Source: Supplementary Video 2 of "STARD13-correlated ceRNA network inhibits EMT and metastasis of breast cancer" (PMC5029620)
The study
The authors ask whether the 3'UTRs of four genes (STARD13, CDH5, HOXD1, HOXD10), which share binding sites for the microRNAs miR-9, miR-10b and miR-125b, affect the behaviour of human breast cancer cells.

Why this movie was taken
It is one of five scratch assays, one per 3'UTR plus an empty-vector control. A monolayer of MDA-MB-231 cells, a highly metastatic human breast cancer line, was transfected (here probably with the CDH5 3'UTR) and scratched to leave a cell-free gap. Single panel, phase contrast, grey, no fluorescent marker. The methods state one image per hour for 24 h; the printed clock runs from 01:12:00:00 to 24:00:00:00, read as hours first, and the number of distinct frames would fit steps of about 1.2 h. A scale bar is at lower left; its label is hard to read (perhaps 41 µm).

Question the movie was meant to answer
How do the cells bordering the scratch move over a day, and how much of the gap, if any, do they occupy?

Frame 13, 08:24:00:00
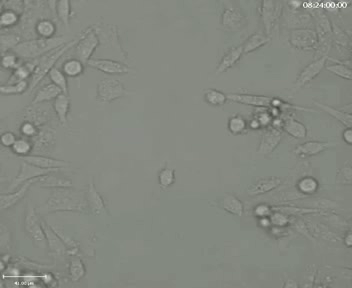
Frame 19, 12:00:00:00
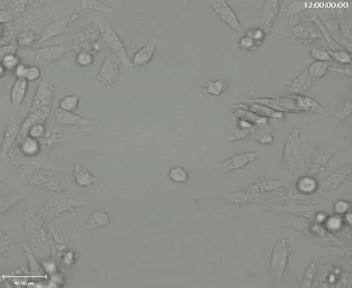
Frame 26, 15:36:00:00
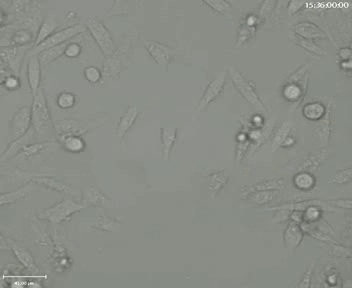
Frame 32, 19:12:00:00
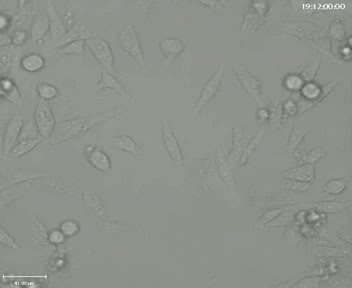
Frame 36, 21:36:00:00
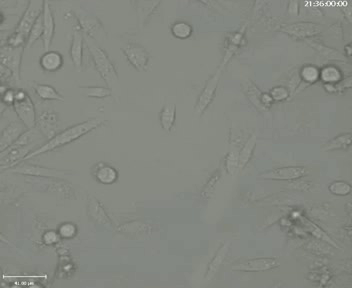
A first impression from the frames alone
A lone cell patrols the gap lengthwise, staying close to one line for about 15 h instead of crossing. Seen: after entering from the near border (06:00–08:24), the probable same cell stays within a band of roughly 10–15 µm measured across the gap until 24:00. Over the same time it shifts by tens of µm, perhaps about 90 µm, along the gap, with stalls, roundings and re-elongations. The field is fairly steady here: a stationary round far-side cell barely shifts from 08:24 to 16:48. The notes describe turning and stalling but not this confinement. Inference: the cell may follow a groove or matrix track left by the scratch tool, be kept off both borders by repulsive contacts or secreted cues, or simply show chance in one trajectory.

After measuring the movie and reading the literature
Lone cell's lengthwise path is mostly a run
One breast cancer cell in the middle of a scratch stayed within about 11 µm across the gap while moving about 93 µm along it, but it stalled and then ran mostly one way, only 4 of 10 other loose cells lined up with the gap (not clearly more than chance), and the clock behind the "15 hours" is unreliable.

What cannot be tested comes first: no stain, surface image, barrier-made gap or dense sampling exists, so no cause can be shown from these files.

The path itself is real, for one cell in 14 images. It covers 93 µm along the gap within an 11 µm band across it, and automatic re-centring agrees (12 by 91 µm). A stationary neighbour excludes stage drift for the last stretch. An identity swap near frames 32 to 34 is unlikely but possible.

"Patrols" is wrong. The cell first jitters over 11 by 12 µm, then runs mostly towards the top; 10 of 13 steps go that way.

"About 15 h" is unsafe. Eleven of 20 distinct HOXD1 images also occur in the Vector movie, yet the same picture reads 14:24 in one and 06:00 in the other. This movie carries the same even 1.2 h labels. By inference the span may be nearer 6.5 h. The lone cell's 12.0 µm mean step resembles the 12.7 µm of a STARD13 cell under half-hour stamps, which fits but proves nothing.

Does the gap guide cells? Against it, none of 3 other gap cells in this movie follows its axis. Over all fields, 4 of 10 other tracks lie within 20 degrees, against about 2 expected (P 0.16), and the pooled lengthwise lean has P 0.089. The same test detects four lone-like tracks easily, so strong general guidance is unlikely, but weak guidance could be missed.

For guidance, the STARD13 movie holds a second narrow run, 6 by 63 µm, and HOXD1 an uncertain one. Including the lone cell, the lean reaches P 0.020, though that cell prompted the question. Simple walks rarely give such a path (P 0.0002 to 0.005). A stall plus a straight run in a random direction gives 0.016 to 0.046, but I chose that model after seeing the path.

The best account, about 65% likely, is a persistent run that happened to point along the scratch. Strongly varying persistence of this line on plastic is published (PMC4491834), and engineered contact guidance too (PMC5997297). What is left as new is one case in a scratch. The paper's Figure 3, S4 and S5 plot counts, wound width and adhesion, not single cells.

For anyone reusing these videos, the shared HOXD1 and Vector images matter more than this path. The files cannot say whether an upload or labelling mix-up caused them.

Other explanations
1. Groove or matrix remnant from the scratch tool (about 12%). For: path parallel to the scratch within 1 degree; lengthwise tracks in 2 other fields. Against: no line visible in compressed frames; 0 of 3 other gap cells in this movie follow it; crosswise cells in STARD13 and HOXD1. Needed and impossible here: surface or matrix stain, barrier-made gap.
2. Repulsion or cues from both borders (about 12%). For: mid-gap position, flat across-gap MSD, negative lag-1 step correlation across (-0.35) against +0.53 along, though position error also makes the former negative. Against: other cells approach mid-gap and each other; the STARD13 cell sits by one side's invaders, not mid-gap. No cue measured.
3. Two cells joined in one track (about 8%). For: coarse sampling, second cell lost at frame 34. Against: shortest links are consistent before and after.
4. Stage drift (under 3%). Against: stationary cell in frames 34-40. Earlier frames less well controlled.

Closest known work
PMC4491834 (opened, passages) is nearest: MDA-MB-231 on uncoated and fibronectin-coated plastic, persistence and activity varying in time and between cells, very persistent on fibronectin. Same: line, flat surface, stalls and runs. Differs: no scratch, 1 min sampling, 69 and 177 cells. What is left as new: one example of such a run lying along a scratch.
PMC6841739 (opened, passages): heterogeneous persistence, mainly A549; no gap.
PMC5997297 (opened, passages): contact guidance of MDA-MB-231 in 10 µm channels and aligned collagen; the guide is engineered.
PMC5739469 (opened, passages): says scratching destroys matrix coating; bears on the groove idea only.
PMC7996888 (not opened, search opening only): particle tracking in scratch-assay phase contrast.
8 searches of titles and abstracts found no lengthwise lone cell.

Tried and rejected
My first draft said STARD13 had no isolated gap cell: wrong, corrected after checks. Whole-field registration for drift: left and right disagree. Debris template chains: slid at low scores. Outline segmentation: fragmentary. Uncorrelated and persistent-walk nulls: both reject, reported above. HOXD1 and Vector as independent replicates: rejected, shared images. Positive control of the rotation test: four lone-like tracks are detected (P below 0.0002, 5,000 draws), so it can see strong guidance; weak guidance could be missed with 10 tracks. A search for a correction of the paper found none.

